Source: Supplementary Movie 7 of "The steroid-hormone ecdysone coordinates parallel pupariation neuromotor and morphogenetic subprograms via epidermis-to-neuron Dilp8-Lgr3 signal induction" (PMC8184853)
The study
At the end of larval life a fly larva reshapes its body into the puparium, the case in which it metamorphoses. The authors film this behaviour and test how hormone and peptide signals control its movements and the hardening of the cuticle.

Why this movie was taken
It is part of the basic description of the normal pupariation motor program. It shows a single Drosophila melanogaster larva in a small behavioural arena under blue light. The calcium reporter GCaMP6f is expressed in muscles (mhc»GCaMP; green, brighter when muscles contract). The animal appears to be a control type; the exact genotype and the side facing the camera are not stated. There is one panel. The printed label "pre-GSB" is the authors' name for the stage before glue spreading behaviour (GSB), in which the larva spreads salivary glue on its underside. The first and last frames are marked 4X speed; whether the speed changes in between is unknown. No clock or scale bar is visible in these frames.

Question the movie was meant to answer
Which muscles are active, where and when, and how do body shape and position change during pupariation?

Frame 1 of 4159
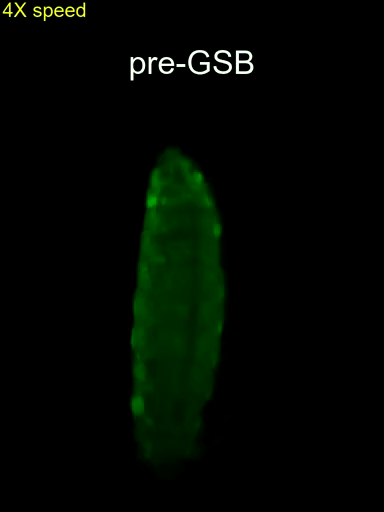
The moving parts here are the body-wall muscles of a larva about to turn its own skin into a puparium. In Drosophila larvae, each half-segment carries about 30 muscle fibres, driven by motor neurons in the ventral nerve cord. They pull on a soft cuticle around pressurised fluid: longitudinal fibres shorten segments, while transverse fibres help narrow them. Calcium entering and released within a fibre triggers its contraction, and mhc»GCaMP reports that calcium. At pupariation, ecdysone is known to set off both cuticle remodelling and, through epidermal Dilp8 acting on Lgr3 neurons, a stereotyped motor program. The film asks which muscles build each step: shortening the body, retracting the front segments, and spreading glue underneath before the cuticle hardens.

At this moment the larva is still long and slender, with a tapered, presumably head end that has not been drawn in, so reshaping is not yet far advanced. Muscle calcium is mostly low, with somewhat stronger signal in anterior segments and isolated bright patches along the flanks, unequal between the two sides. These are probably locally active fibres, although muscle seen edge-on would also look brighter. No coordinated whole-body contraction is evident, but a single frame cannot reveal rhythm or wave direction.

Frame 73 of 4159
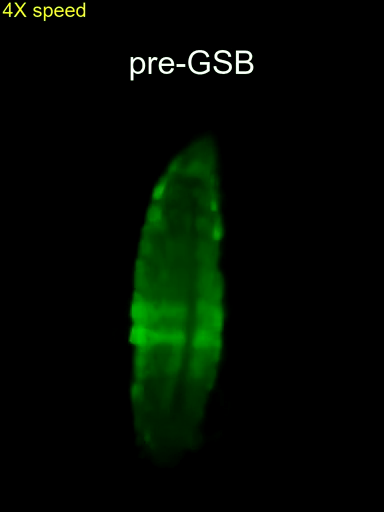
The larva's trunk muscles have switched from near-silence to a coordinated, segment-wide contraction, much like a crawling wave. At first, calcium stayed mainly in the anterior muscles while the head tip changed from pointed to blunt, and the trunk dimmed. The flank patches then flared as the head stretched out and bent to one side. Now fibres on both sides of about two neighbouring mid-posterior segments are active together, separated by a dark longitudinal strip that is probably a midline gap between left and right muscle fields.

Motor neurons of both half-segments are therefore probably firing together. The posterior flank patches dimmed as this more anterior band appeared, and the tail end looks slightly drawn in, which would fit a tail-to-head wave as in forward crawling, but one band cannot settle direction. The body remains long, so this is not yet lasting shortening. Because the flank patches faded and returned, edge-on viewing alone cannot explain them.

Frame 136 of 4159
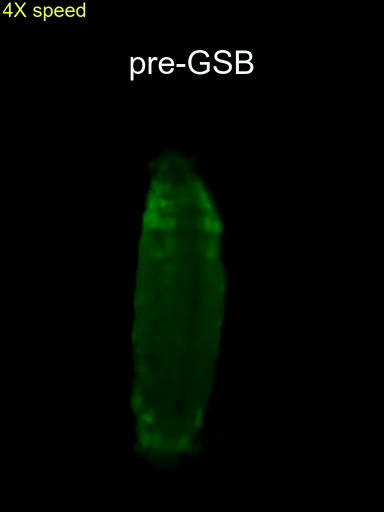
The larva's motor system has gone from local head movements to a brief, nearly whole-body contraction, which is now ending. The earlier trunk band faded within a few frames and left the body displaced: a mid-trunk segment border had moved headward by about a quarter of a segment and stayed there, and the tail drew up after it. The band therefore probably belonged to a forward crawling step. The trunk then stayed quiet while anterior muscles flickered and the head swung to the opposite side.

Fibres in essentially all trunk segments next lit up together on both sides, strongest along the flanks, where segments bulged between notched borders and the front end narrowed. That suggests widespread motor neuron firing rather than segment-by-segment recruitment, though a very fast wave could be missed. The front trunk border was pulled tailward and the rear one headward, shortening the trunk by about a tenth, so longitudinal fibres are really shortening and probably raise internal pressure.

The trunk has now dimmed and regained its length, while anterior segments and the tail end remain active, so those ends were probably driven longer or again. The shortening was temporary.

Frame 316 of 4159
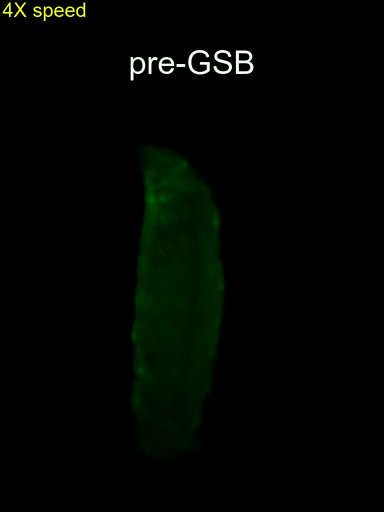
The larva rests, then returns to probing with its head, bending it by contracting one side of its front segments more than the other. After the whole-body contraction, muscle calcium fell almost everywhere and the head stayed blunt, with only weak anterior activity. The head then pushed out to a point as head muscles and lateral patches in the front segments lit up on both sides, with patches along one trunk flank. Probably the lateral fibres squeeze body fluid forward, extending the head hydraulically.

The head curved to one side while that side's anterior muscles were brighter. With it extended and bent, a second brief band of trunk activity flashed, on both sides and this time in the first trunk segments, and was gone within a few frames. It resembles the earlier crawling band but left the trunk where it was, so it may be an abortive step.

The head then swung across as the opposite side became stronger. This fits alternating motor drive to left and right longitudinal fibres, as in larval head casting. The head is still bent while calcium fades, so the posture is relaxing or needs little drive. The tail ends up almost where it was and the head reaches out again: puparium shape is not yet fixed.

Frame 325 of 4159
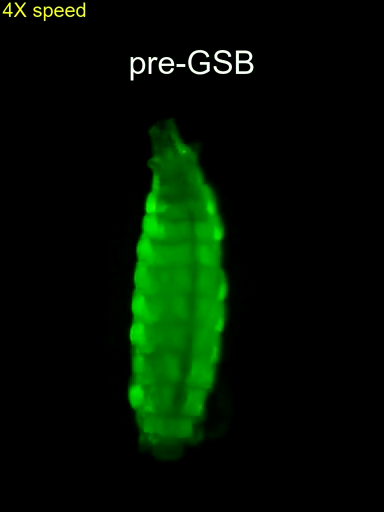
The larva's trunk muscles fire together in a second whole-body contraction, following the head bend almost at once. Calcium jumps from near rest to high in every trunk segment on both sides within a few frames, with no visible wave, so a shared central command probably recruits the segmental motor neurons almost simultaneously. The strongest signal is in the lateral fibres, where each segment bulges between notched borders. One flank looks stronger, but the off-centre midline strip suggests the body is rolled, so that is weak evidence of unequal drive.

The trunk shortens by about a tenth and becomes slightly wider, as its front border is pulled tailward and its rear border headward, so longitudinal fibres probably dominate. The head meanwhile straightens and extends into a narrow snout while its own muscles stay dimmer than the trunk's, which makes the whole larva longer. Trunk shortening is therefore probably driving body fluid forward, with the front segments yielding passively. Paired side projections behind the snout may be the anterior spiracles pushed outward. The cuticle evidently remains pliable, and repetition suggests these contractions are a recurring pre-GSB motor pattern.

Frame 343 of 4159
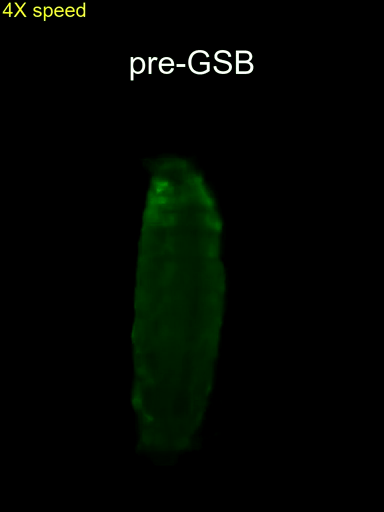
The larva pulls its head in while the trunk is still contracting, and the muscles then relax from the trunk forward. The snout collapses to a blunt end within a few frames as calcium rises in the head and front segments and the trunk stays near its peak. The head therefore shortens against what is probably still high internal pressure, which points to active pull by anterior longitudinal or retractor muscles. The paired projections, probably the anterior spiracles, briefly stand out like horns as the tissue between them sinks back.

Trunk calcium then drops together on both sides, while the front segments stay brighter behind a fairly sharp segmental border. The same late anterior activity ended the first whole-body contraction, so drive to the front segments probably starts later and lasts longer. With calcium nearly at rest, the flank bulges smooth out but the head stays withdrawn, so holding it there needs little muscle activity. Its earlier re-extension warns that this retraction may also be temporary.

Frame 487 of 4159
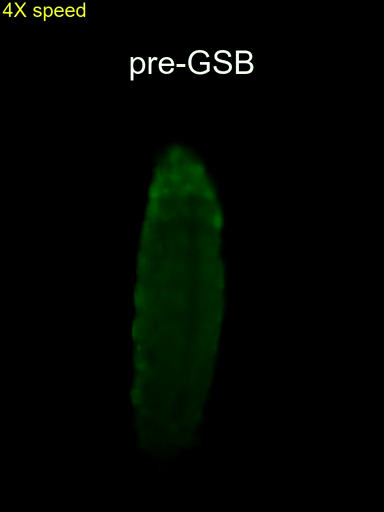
The larva returns from whole-body contraction to head probing, driven mainly by its front segments and interrupted by one brief trunk contraction. Muscle calcium first falls almost everywhere while the head stays withdrawn. The head then re-emerges, leaning toward one side, and lateral patches brighten along the outer side of the bend, including a row along the trunk flank. The retraction was therefore temporary.

With the head extended and bent, a band lights in the anterior trunk on both sides, together with both flanks, and fades within a few frames. A mid-trunk segment border ends about an eighth of a segment farther headward and the tail draws up, so this band, like the first one, probably belongs to a crawling step. Segmental locomotor circuits evidently still run between the global contractions. Afterwards head muscles flare strongly and the head ends straight and pointed, with moderate activity on both sides.

My inner-side longitudinal-fibre explanation of bending is incomplete: the outer patches are probably transverse fibres that help push fluid headward, although body roll may expose that flank better. In crawling larvae, lateral transverse fibres contract together across segments between waves, and have been suggested to help extend the head (PMC10409504).

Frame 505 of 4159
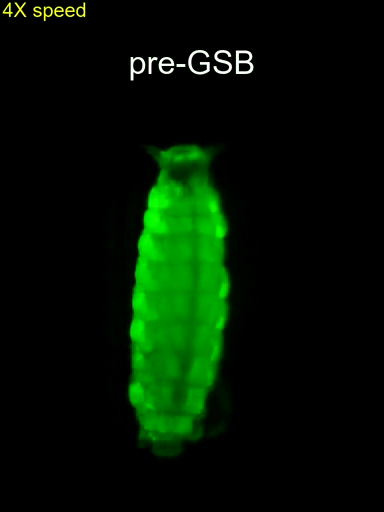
The larva fires a third whole-body contraction and repeats the earlier order: trunk contraction with head extension, then head withdrawal. After a quiet moment with activity mainly in the front segments, calcium rises in every trunk segment on both sides with no resolvable wave, again supporting a shared command. The front end narrows and a thin, dimmer snout shoots out. The tail also protrudes as a dim, narrow stub, so raised internal pressure probably pushes out whichever end is less contracted.

The trunk itself shortens by about 9% and widens slightly, so the pressure probably comes from longitudinal shortening of the trunk segments rather than from narrowing them. The snout then collapses within a few frames while trunk calcium climbs further and the trunk stays short, leaving the probable anterior spiracles standing out like horns. A bright band at the blunt tip suggests head muscles now pull actively, though the dim zone just behind it shows that recruitment is uneven. The tail stub shortens too. Its close resemblance to the second contraction strengthens the case for a stereotyped pre-GSB program.

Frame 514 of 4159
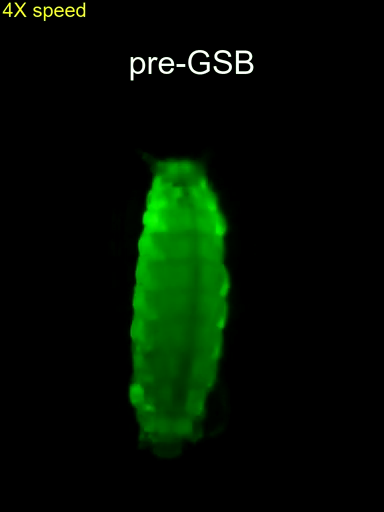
The larva's trunk muscles relax while its front segments stay active and draw the head in further, so the third contraction ends much as the second did. Trunk calcium falls on both sides within a few frames. The front segments remain brighter ahead of a fairly sharp segmental border, and the head tip sinks back toward them between the probable spiracle horns. All the fibres carry the same reporter, so slow GCaMP decay alone is unlikely to explain this difference; motor drive to the front segments probably lasts longer. Falling trunk pressure may also make retraction easier.

Relaxation is uneven within the trunk. Flank patches, including a strong one near the tail, outlast the broad muscle fields beside the midline, so lateral fibres may be released later, although edge-on muscle would also look brighter. The tail stub stays put, so the shortening is almost entirely at the head end. Flank bulges begin to smooth out, a sign that trunk tension is easing.

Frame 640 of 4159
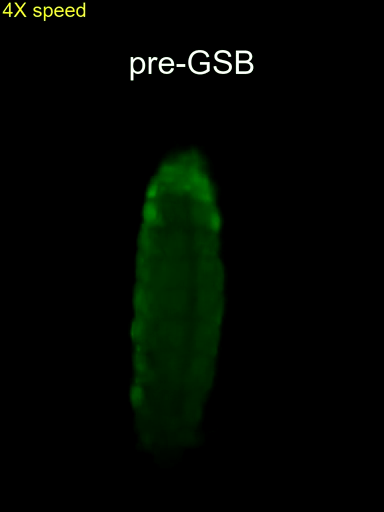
The larva rests, then returns to head probing, completing another cycle of global contraction, near-silence and local anterior activity. Muscle calcium falls almost to baseline, faintest in the trunk, and the trunk segments regain their resting length while the head stays blunt; the flank bulges and probable spiracle horns subside as pressure presumably eases. The head then pushes out toward one side as head and front-segment muscles brighten, swings to the other side, and now leans back, shorter, with anterior activity on both sides.

In the front segments, lateral patches are stronger on the inner side of each bend, supporting alternating left-right drive. One trunk flank, however, stays brighter than the other through both bends, though it flares most when on the outer side. That weakens my link between outer flank patches and bending; body roll probably contributes.

The three global contractions began roughly 195 and then 175 frames apart, hinting at a central rhythm that may be quickening, although three events are few.

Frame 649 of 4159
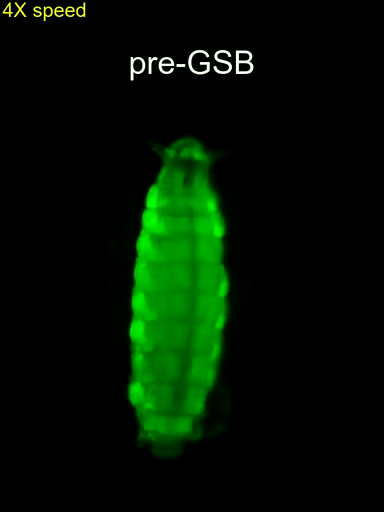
The larva fires a fourth whole-body contraction, and this time its start shows which fibres lead. Calcium rises first in lateral patches along both flanks, in nearly every trunk segment, while the broad fields beside the midline remain dim. Those fields, probably longitudinal fibres, then brighten together along the trunk. So the drive is nearly simultaneous from segment to segment but staggered between muscle groups, although edge-on viewing may exaggerate the flank lead. Within a crawling wave, longitudinal fibres usually lead transverse ones (PMC6994239), but transverse fibres also contract together across segments between waves (PMC10409504). The order here resembles that synchronous lateral phase followed by a longitudinal one, though the body does not visibly narrow while the flanks lead.

The front narrows and extends slightly, and the probable anterior spiracles flare beside a blunt tip. Bright muscle in that tip, with a dim zone behind it, resembles the start of head withdrawal in the third contraction, but withdrawal itself is not yet visible. This contraction began about 155 frames after the last, after gaps of about 195 and 175, so the rhythm seems to be speeding up.

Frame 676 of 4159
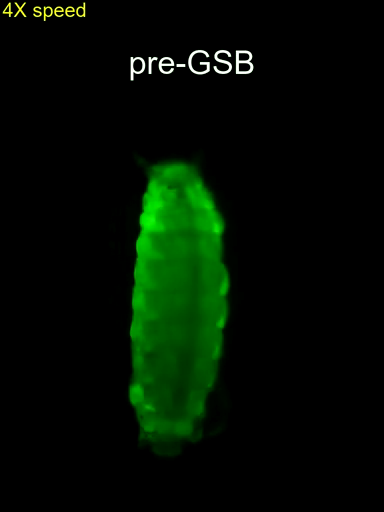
The larva completes its fourth whole-body contraction by pulling in its head, confirming that the bright blunt tip was the start of withdrawal. Calcium rises in the front segments on both sides while the trunk stays near its peak, and the dim zone behind the tip closes to a slit. These segments are probably shortening and folding inward under active muscle pull. The trunk then dims, but the front segments stay brighter ahead of a sharp border, again fitting longer motor drive there.

While the broad fields stay active the trunk is held about 6–8% shorter than at rest and slightly wider, so they behave as longitudinal fibres working against fluid pressure. The hold lasts some 30 frames, at least twice as long as in the first contraction: these bouts are becoming longer as well as more frequent. Most of the further shortening in this step is at the head end.

Trunk flank patches, which lit first, also outlast the midline fields, so lateral fibres may be driven longest, although edge-on viewing could contribute. The withdrawal is still probably reversible, as before.

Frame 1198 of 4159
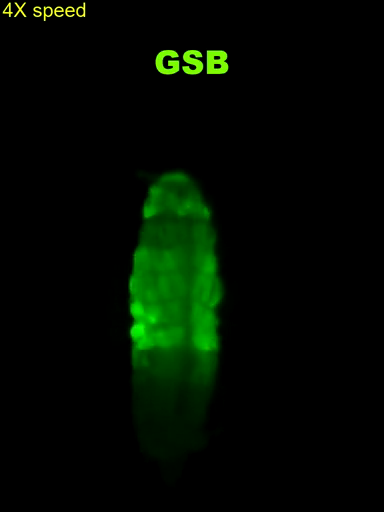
The larva switches motor programs, from repeated whole-body contractions to a travelling wave, and the authors now label this as glue spreading. Before the switch it fired five more whole-body contractions, with peaks about 140, 105, 90, 65 and 65 frames apart. The first two were as strong as before; the last three were weaker, especially in the broad fields beside the midline, so lateral and front muscles came to dominate. Head probing died away and the head stayed drawn in, leaving the quiet larva about 7% shorter than early in the movie. A short silence then preceded the new pattern.

Calcium returned first in flank patches along the whole trunk. A band covering both sides then formed in the anterior trunk, and its rear edge moved tailward by about two segments in 14 frames while the segment just behind the front muscles went dark. Now about four mid-trunk segments are active, ending sharply at a segment border. This is a wave running head to tail, opposite to forward crawling. The tail segments ahead of it are dark and protrude, probably stretched by displaced fluid. Such a wave could work glue along the underside, but the glue is not visible.

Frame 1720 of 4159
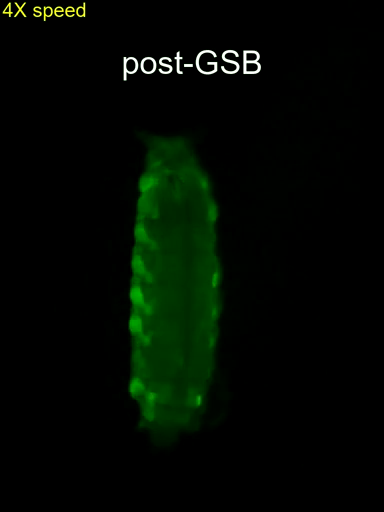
The larva reverses the glue-spreading wave, pushes its front end out again, and then settles into rhythmic pulses dominated by lateral and front muscles. The band swept back from mid-trunk to the anterior trunk within some 14 frames. As it passed, the trunk moved headward by about a quarter of a segment and the stretched tail drew up. The front segments then became the brightest muscle, and the head end lengthened and squared off with the probable anterior spiracles flared at its corners. Two or three near-synchronous trunk contractions ended the episode, about 140 frames after it began.

After a quiet spell, marked post-GSB, calcium has risen in pulses about 65, 75, 100 and 105 frames apart. In each, front muscles and flank patches in nearly every segment dominate, while the broad fields beside the midline reach only about half their earlier strength and the trunk shortens by some 3–5%. The last pulse is now fading, with muscle near the tail still active. Through successive quiet gaps the front stays farther out, unlike the head that kept withdrawing before spreading, so pulses may be holding or moulding it. Separate drive to lateral, probably transverse, fibres could help keep the body narrow while its shape sets.

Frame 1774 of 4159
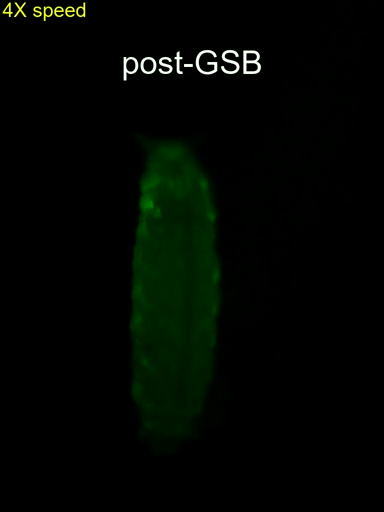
The larva's lateral muscles relax, roughly from tail to head, after a brief contraction at the tail end. As the hindmost flank patches weaken, a band of muscle lights across the tail base on both sides, then fades. The mid-trunk patches go next, leaving only a few active fibres in the front segments, strongest on one flank. GCaMP decay alone should not produce this order, so motor drive probably withdraws progressively forward, or a weak wave is travelling headward. The broad fields beside the midline never join in strongly, unlike in the pre-GSB contractions.

The segment notches smooth and the tail lengthens slightly, so the posterior cuticle still yields. The trunk does not visibly widen when its lateral fibres fall silent, which weakens my idea that they hold it narrow. The squared front with its probable spiracle horns also stays put, again suggesting passive support, although low pressure remains possible and this quiet interval is short.

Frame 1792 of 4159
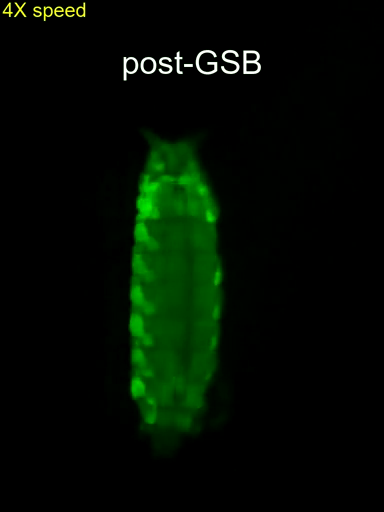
The larva fires another contraction in its post-spreading series, the sixth and about 100 frames after the last, led by lateral muscles and the front segments rather than by the broad trunk fields. From near-silence, calcium rises in the front segments and in flank patches almost along the whole trunk, already strong in a posterior patch. The fields beside the midline follow only modestly, and muscle at the tail base joins last, on both sides. That order does not fit a simple wave, so a shared command probably reaches different muscle groups with different strength and delay. Much of the left-right difference may come from body roll, as the off-centre midline suggests.

The front segments narrow and the tissue between the probable spiracle horns sinks into a notch, while the trunk shortens by only about 3%, compared with nearly a tenth before glue spreading. Weaker drive to the longitudinal fields or a more resistant body wall could explain the smaller shortening. The front still moves with each contraction, so it is not yet set.

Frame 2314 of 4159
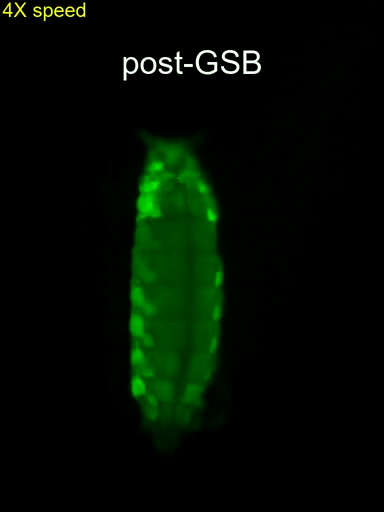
The larva's muscles settle into a regular cycle of pulses separated by near-silence, with a repeatable order inside each one. Whole-body pulses peak some 75–100 frames apart. Front-segment and flank muscles come on together or with the front slightly ahead, and the broad fields beside the midline follow at lower intensity, joined by paired blocks near the tail. The front segments and the first trunk patches then fade while mid and posterior flank patches persist, and the pulse usually ends with a separate flash of the tail-base band. Relaxation therefore now runs broadly from head to tail, the reverse of the order I saw earlier, so that order was not fixed. A central pattern generator with staggered motor pools would explain this.

Now a new pulse is rising: the front segments and posterior flank patches are bright, while patches just behind the front border lag.

Each pulse shortens the trunk by only about 3%, and it springs back as calcium falls. Overall shape hardly changes, so the pulses probably build tension against a resistant body wall, although hardening itself is not visible.

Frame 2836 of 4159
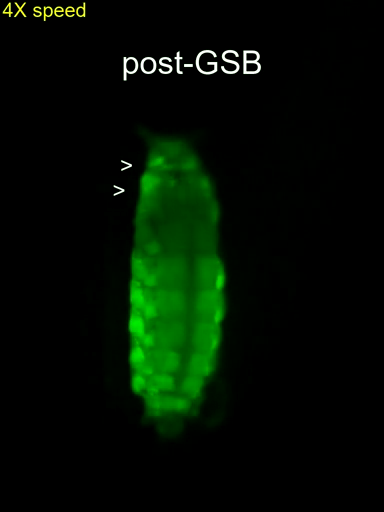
The larva's pulse rhythm quickens and then breaks into one long contraction of the rear half of the body. Pulses like the earlier ones keep coming, about 75 frames apart at first and 55–65 frames apart later, still using front and flank muscles, paired rear blocks and a closing tail-base flash. Such reuse suggests a central circuit repeatedly recruits the same motor neurons.

The present contraction began like the others, with the front and the whole trunk rising together. The front segments and anterior trunk then dimmed, but about five posterior segments stayed strongly active behind a sharp border, with surges on top. It has lasted about 70 frames, more than twice an ordinary pulse. Lateral patches and the broad fields beside the midline fire together at nearly equal strength, so the weak response of those fields after spreading was not fixed. Because the border stays put, this is a held rear-body command rather than a wave passing forward. The rear trunk is pulled in and the tail stub is shorter.

Head muscles are also active, ahead of a dark transverse furrow near the authors' arrowheads, possibly a fold between contracting front segments. Overall trunk shape hardly changes.

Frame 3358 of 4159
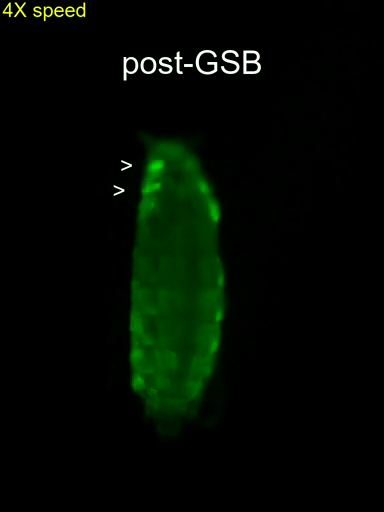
The larva ends its long rear contraction and resumes whole-trunk pulses, now faster and with the broad midline fields fully engaged. Trunk calcium fell, leaving a few flank patches and a tail-base flash, and front-segment fibres refired alone during a short pause. Whole-trunk pulses then returned about 55–90 frames apart, with smaller ones in between. In each, flank patches, front segments and the fields beside the midline rose together, and the midline fields were almost as bright as the flanks, recovering from their weakness just after glue spreading.

Between pulses the trunk goes nearly silent while fibres in the front segments near the authors' arrowheads keep refiring and the tail base flashes separately. Front and tail motor neurons are therefore probably driven partly independently of the trunk command. The latest pulse has just peaked and is fading: posterior patches on both flanks and, faintly, the fields beside the midline are the remainder of it.

The dark furrow between the front segments has gone, so it was not a fixed fold. Despite strong drive to the longitudinal fields, the trunk shortens by only about 2–5% and springs back, which fits a stiffer body wall better than weak muscle drive.

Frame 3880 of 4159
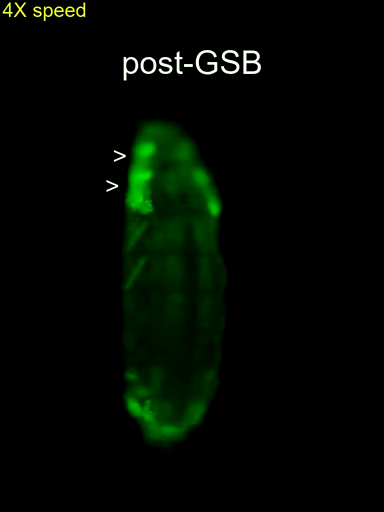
The larva keeps firing whole-trunk pulses, and then drive becomes patchier while the front and tail muscles stay active. Strong pulses of flanks, midline fields and front segments come about 50–75 frames apart with smaller ones between, the trunk shortening by about 3% each time, and tail-base muscle flashes as they fade.

The view then changes abruptly, almost certainly at a cut: segments become about 17% longer and the body 11% wider at once. The missing tail stub and spiracle horns and the stouter trunk therefore cannot be read as movements, although the ends may have been drawn in during unfilmed time.

After the change one pulse still recruits flank patches, midline fields, front and rear blocks together, followed by weaker, irregular ones. Front lateral muscles and a tail-base arc stay bright through most gaps, as do thin oblique fibres on one flank of the anterior trunk, so drive is selective even within a segment. Segment borders now hardly move during pulses, so the muscles contract almost isometrically. That fits a body wall that has stiffened, though weaker contraction could contribute. At present front and rear muscles are active while most of the trunk is dim.

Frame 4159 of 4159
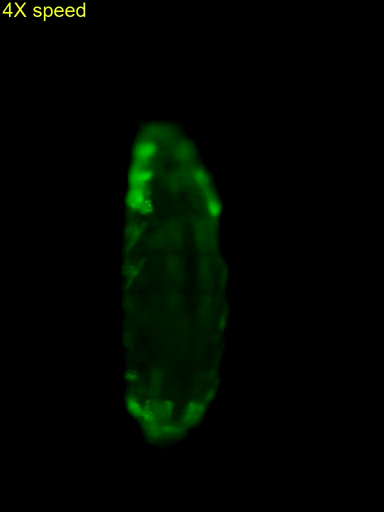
The larva keeps contracting muscle at both ends while its trunk lateral fibres fire in repeated bouts, without visibly changing the body outline. In the first bout, paired blocks near the tail and posterior flank patches light first, and patches in successively more anterior segments join over about 35 frames. The posterior patches then fade before the anterior ones. That is a slow tail-to-head wave in the lateral fibres, on one flank at least. Later bouts differ: one stays in the posterior half, another briefly engages the midline fields on one side only, and the last spreads along most of the flank. The coordinated whole-trunk command seems to be breaking up into local, sometimes one-sided, drive.

The front lateral fibres dim between bouts but never go dark, so end activity is probably a background that rises and falls. Persistent brightness could partly reflect higher resting calcium or edge-on muscle. The fields beside the midline stay weak through most of the trunk.

Segment borders stay almost fixed through active and quiet phases, unlike the reversible shortening before glue spreading. That fits cuticle setting around the body, but stiffness was not measured, and weaker contractions or continued tension at the ends could also explain it.

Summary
Motor neurons drive body-wall muscle against pressurised fluid in a sequence of distinct programs. Before glue spreading (frames 1–1163) the larva alternated head probing, a few brief segmental bands (71, 267, 428; the first and third moved the body slightly headward) and nine whole-body contractions (peaks near 127, 330, 505, 659, 800, 904, 995, 1058, 1121). Both sides of every trunk segment fired almost together; the trunk shortened by about 6–10%, the head was pushed out, then withdrawn. The intervals fell from about 200 to 65 frames, while the last contractions weakened and head probing faded.

During glue spreading (about 1163–1305) a band of activity ran head to tail to mid-trunk (1184–1198), then back headward (1205–1212). The body shifted slightly headward and the front extended. Afterwards came rhythmic pulses, 100 then about 60 frames apart, first dominated by flank and front muscles, with one long rear-half contraction (2766–2850), then with full midline activity (2934–3543). The view changes abruptly near 3595; later pulses were weaker and patchier, and segment borders hardly moved. Cuticle setting is inferred, not measured.

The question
The movie answers this largely. Muscle activity by region and phase is clear: synchronous whole-trunk contractions before spreading, with the front active longest (343, 514, 676); a two-way travelling band during spreading (1184–1212); then rhythmic pulses of front, flanks and midline fields, usually closed by a tail-base flash (1702–1744, 2136–2180). Individual muscles cannot be named securely.

Head extension and withdrawal are clear (498–512). The quiet larva was about 7% shorter just before spreading than near frame 180, mainly through head withdrawal, but the front re-extended by about 1500, so net shortening is not shown. The view change near 3595 enlarges the body, so the apparent widening and rounded ends cannot be measured. The movie does not show the glue, nor which hormone or peptide causes any step.

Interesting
Whole-body contractions quickened before glue spreading, then gave way to a two-way wave. A rising central drive may trigger the switch once it passes some threshold. I am sure of the intervals, but this is one animal and the link is a guess. Imaging motor neurons in many larvae, and asking whether the interval predicts the onset of spreading, would test it.

Trunk shortening per contraction fell from nearly a tenth before spreading (505, 659) to about 3% after it (1800, 2227), and stayed small when the midline fields recovered (3291, 3543). The body wall may be stiffening. I am fairly sure of the shortening, less of the cause, because muscle force was not measured. Cuticle stiffness tests at each phase would help.

Flank muscles lit before the fields beside the midline (645–652) and dominated just after spreading (1422). Central circuits may drive lateral, probably transverse, fibres separately, as they do between crawling waves (PMC10409504). I am moderately sure, because edge-on muscle looks brighter. Imaging from the side, and silencing transverse motor neurons, would test it.

